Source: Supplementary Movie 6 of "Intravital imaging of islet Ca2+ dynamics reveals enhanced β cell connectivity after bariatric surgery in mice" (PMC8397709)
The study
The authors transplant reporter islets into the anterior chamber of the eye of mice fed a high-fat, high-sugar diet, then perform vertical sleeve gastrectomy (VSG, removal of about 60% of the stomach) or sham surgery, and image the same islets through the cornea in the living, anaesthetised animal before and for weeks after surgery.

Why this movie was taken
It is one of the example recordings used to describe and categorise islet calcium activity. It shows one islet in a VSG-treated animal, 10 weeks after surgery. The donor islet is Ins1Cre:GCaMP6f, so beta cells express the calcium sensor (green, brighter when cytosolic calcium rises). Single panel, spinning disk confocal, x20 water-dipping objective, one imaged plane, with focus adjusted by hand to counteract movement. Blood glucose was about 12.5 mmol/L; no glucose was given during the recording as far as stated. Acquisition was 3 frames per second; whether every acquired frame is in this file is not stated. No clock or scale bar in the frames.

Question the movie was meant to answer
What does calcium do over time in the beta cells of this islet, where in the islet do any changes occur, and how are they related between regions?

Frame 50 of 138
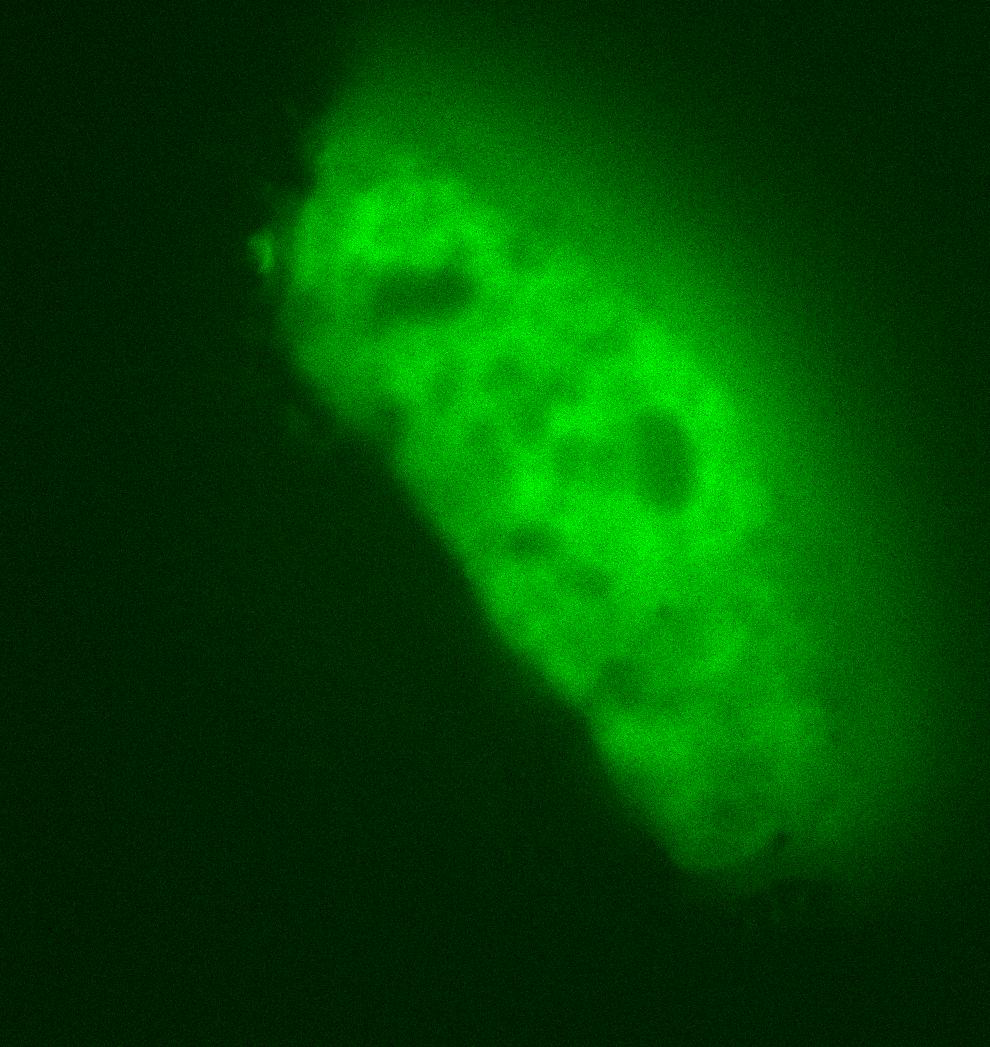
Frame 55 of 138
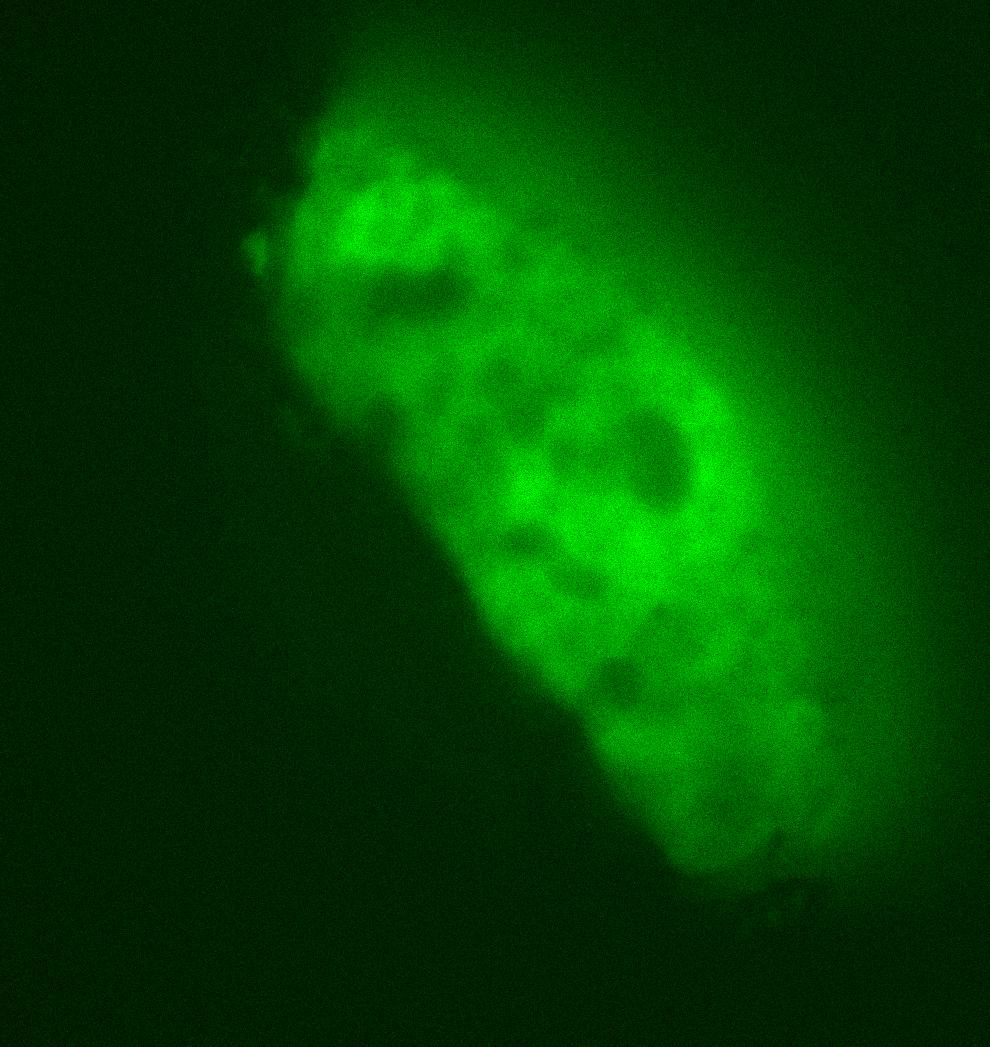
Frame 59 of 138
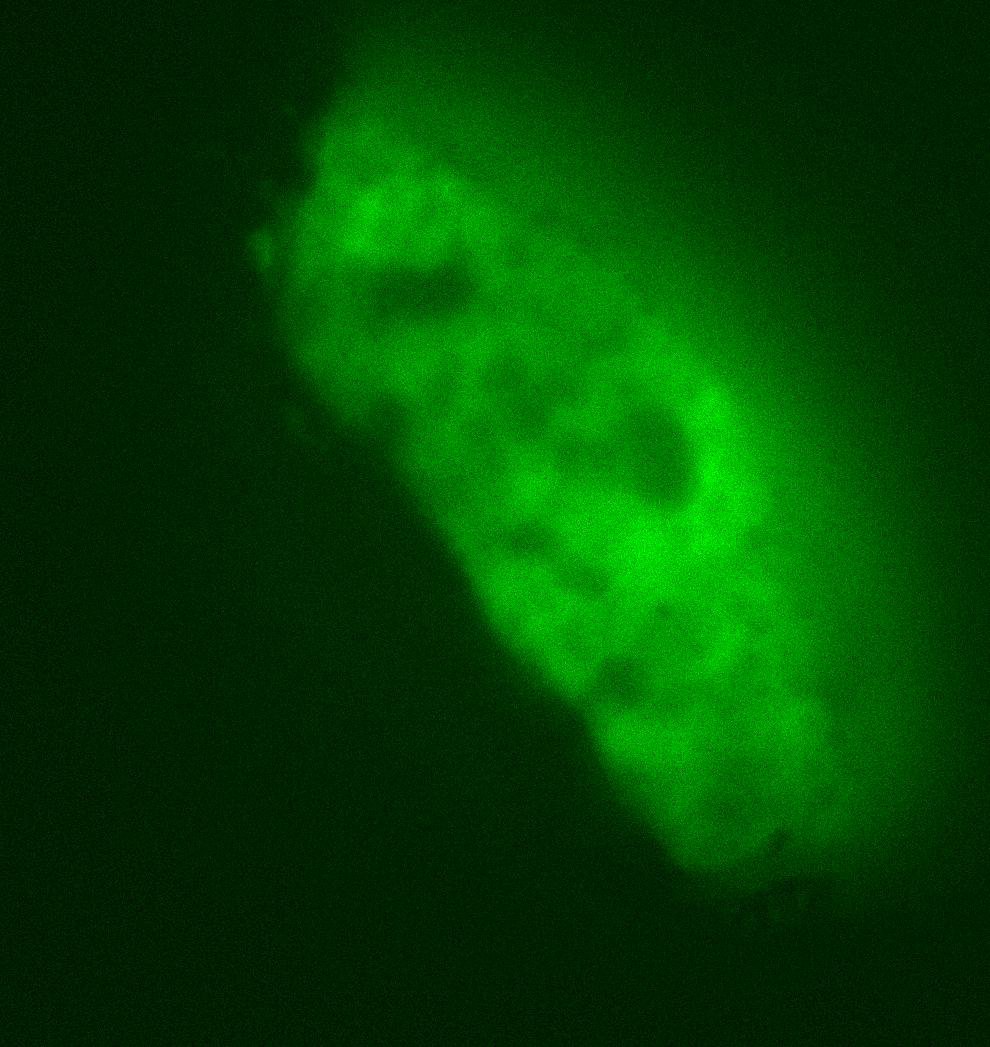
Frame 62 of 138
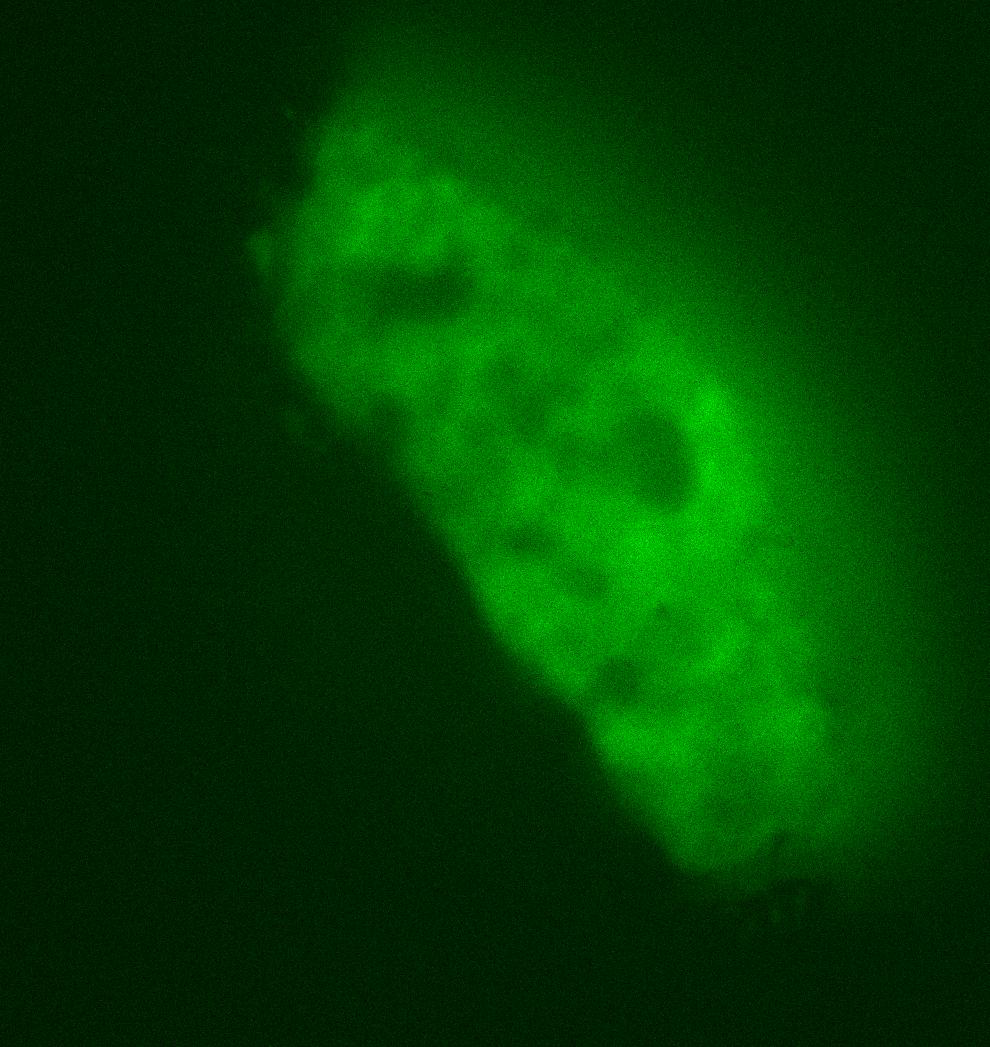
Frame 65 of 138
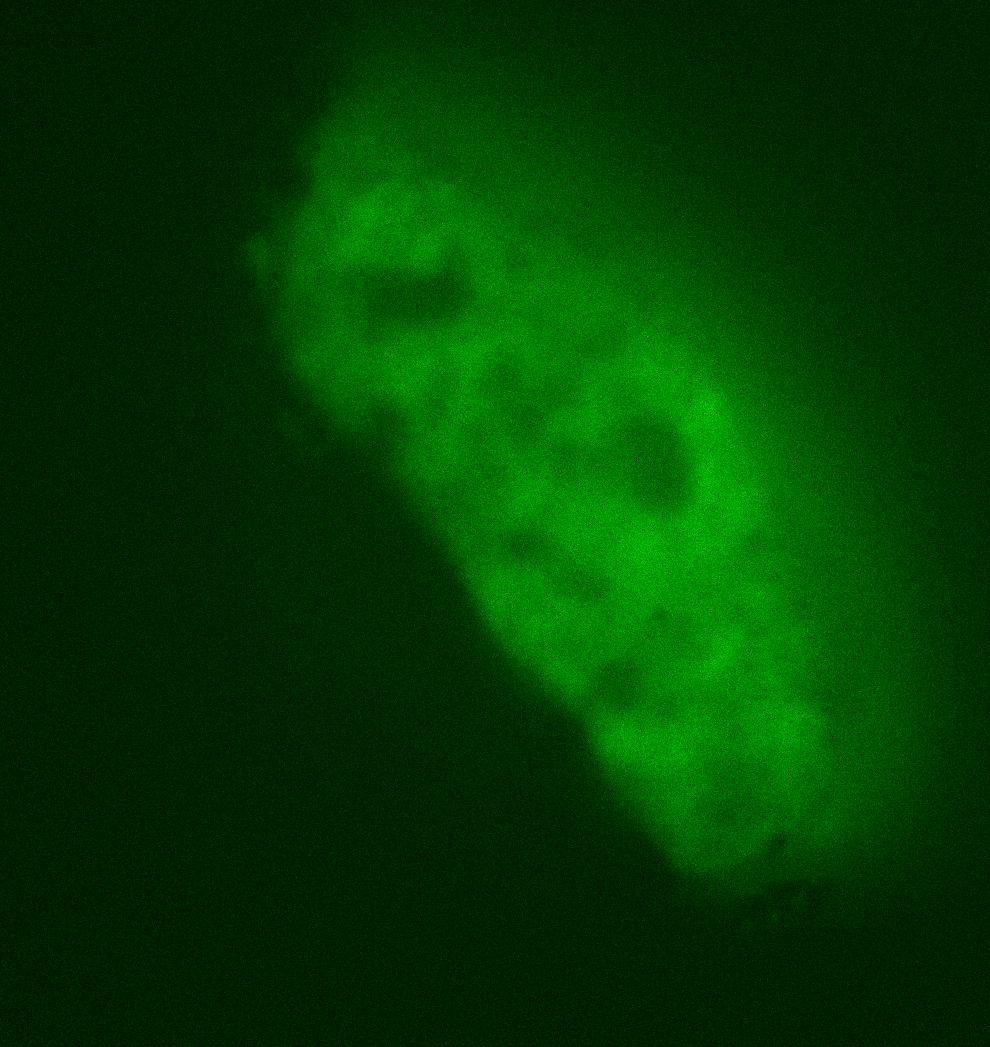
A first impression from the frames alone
Calcium recovery travels as a slow, ordered front that does not follow the order of the rise. The rise crosses the islet in about five frames, while half-recovery takes about seventeen frames to pass from the band below the cleft to the lower end. Recovery starts in a region that was neither first nor last to be recruited. Gap junctions are known to synchronise beta cells, so such a wide spread of endings suggests that each region's own potassium currents, metabolism or calcium clearance sets its stop time, with coupling only partly sharing it. The movie cannot choose between these causes.

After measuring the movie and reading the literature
Islet calcium switches off slower than it rises
In one complete calcium event of this transplanted islet, calcium rises across the tissue within about 1 to 2.5 seconds but switches off region by region over about 5 to 6 seconds, starting in an off-centre band; one of the other five movies clearly shows the same, and one does not.

What cannot be tested comes first: the cause. These files hold no voltage, coupling or metabolic data, and this movie holds one complete event, so whether the order repeats in this islet is unknown.

Beta cells in an islet are electrically coupled, so calcium events usually sweep across it quickly. The first reader proposed that here the switch-off is slower than the switch-on and in a different order. For this event that is correct. The band below the upper cleft reaches half-recovery at frame 53, the pole at 62, the centre at 65, the gap surroundings at 66 and the lower end at 72-73. Across 296 tiles the fall spreads over 14.6 frames (10-90%), against 3.5 for the first rise and 6.1 for the second; a null with one shared time course gives under one frame. At matched half-height the ratio is about 2.6. Order survives other thresholds, peaks and baselines. A jump at frames 41-43 does not explain it: the image returns while the band continues down to its pre-event level.

Two details change. Recovery is not one front: it begins in the band and expands both ways, in blocks. And the lower end, last to recover, is among the first to rise next (rho -0.83), but this is one shared axis in one pair of events and vanishes without a linear gradient. Relation to the preceding rise is weak, its sign depending on threshold (-0.39 to +0.17).

Across the other movies the wide ending repeats in one of five. Movie 1, a sham islet at week 0, rises over 3.5 frames and falls over 15, so it is not special to surgery. Movie 4 goes against: its fall is no wider than its rise, though intensity dips disturb it. Movie 5 falls in the opposite direction during a large shift. Movies 2 and 3 give no test.

The best explanation is a regenerative, quickly shared rise and regionally different stopping, partly shared by coupling. Clearance speed alone fails, because regions leave the plateau at different times. A conducted repolarisation wave remains possible, and in Movie 1 weakly responding regions fall first.

The paper plots part of this without comment (Fig. 2b-iii). The principle is known: in islet slices, ends of oscillations travel as waves that need not follow the starts, and early cells may repolarise first or last. What remains is an in vivo, slow-event case with a several-second spread.

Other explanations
1. Repolarisation wave conducted from the band. For: contiguous map from one site; repolarisation can travel as a wave. Against: uneven, block-like spread, much slower than the rise through the same tissue. About 0.3; not separable from the favoured reading here.

2. Different calcium clearance speed only. Against: onset of fall differs by about 22 frames, while the 80-to-20% fall takes about 8-18 frames within regions. For a part: the band, first to fall, is among the slower decays (15 frames). About 0.05.

3. Movement or focus. For: a jump of about 16 full-resolution pixels at frames 41-43, just before the band falls, and slower drift at 55-80. Against: the jump has reversed by about frame 46, the band continues to its own pre-event level (77.4 before, 78.7 after), and the sequence is visible in raw frames. About 0.03.

4. Out-of-focus light or amplitude differences shifting thresholds. Against: order stable to baseline and peak choice and to 80, 50 and 25% thresholds (rho 0.93-0.99); amplitude against fall is only -0.20 in this movie. About 0.02.

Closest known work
NEAREST: PMC3855743 (passages read). Start and end maps of calcium and voltage oscillations in mouse islet slices at 12 mM glucose. Ends spread as waves; calcium ends ran more than 90 degrees off the start direction in 2 of 6 islets, voltage ends roughly opposite in 2 of 6; cells that depolarise first might repolarise first or last. SAME: ordered ending not predictable from the start. DIFFERS: slices, 2-3 s oscillations; here in vivo, plateaus of about 17 s and an ending spread of about 5-6 s. LEFT AS NEW: only this in vivo slow-event case and the size of the dispersion.

PMC11820133 (passages read): isolated islets in 3D; early-phase cells depolarise and repolarise first; wave axis rotates in many islets. DIFFERS: here the first to rise are not the first to fall.

PMC3554663 (passages read): deactivation after glucose removal occurs in separate groups over tens of seconds but is more synchronous than activation, the opposite asymmetry, in glucose steps.

PMC10803032 (passages read): in models duty cycle follows intrinsic metabolism or K-ATP; indirect support.

PMC8988149 and PMC13124488 (passages read): deactivation delays and methods; no within-wave ending maps in the passages read.

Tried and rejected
Motion or focus as the cause; threshold and baseline choice; noise null and split-pixel repeat. Fast plateau bumps as a coupling readout gave inconsistent region-to-region correlations and are not used. Movie 5 as a second test: rejected, as the field shifts during the fall; a first attempt failed from a software error. Local last-off, first-on matching: rejected, it vanishes without the linear gradient. Speeds in um/s are not given because the scale bars of Figs 2 and 4 looked inconsistent.

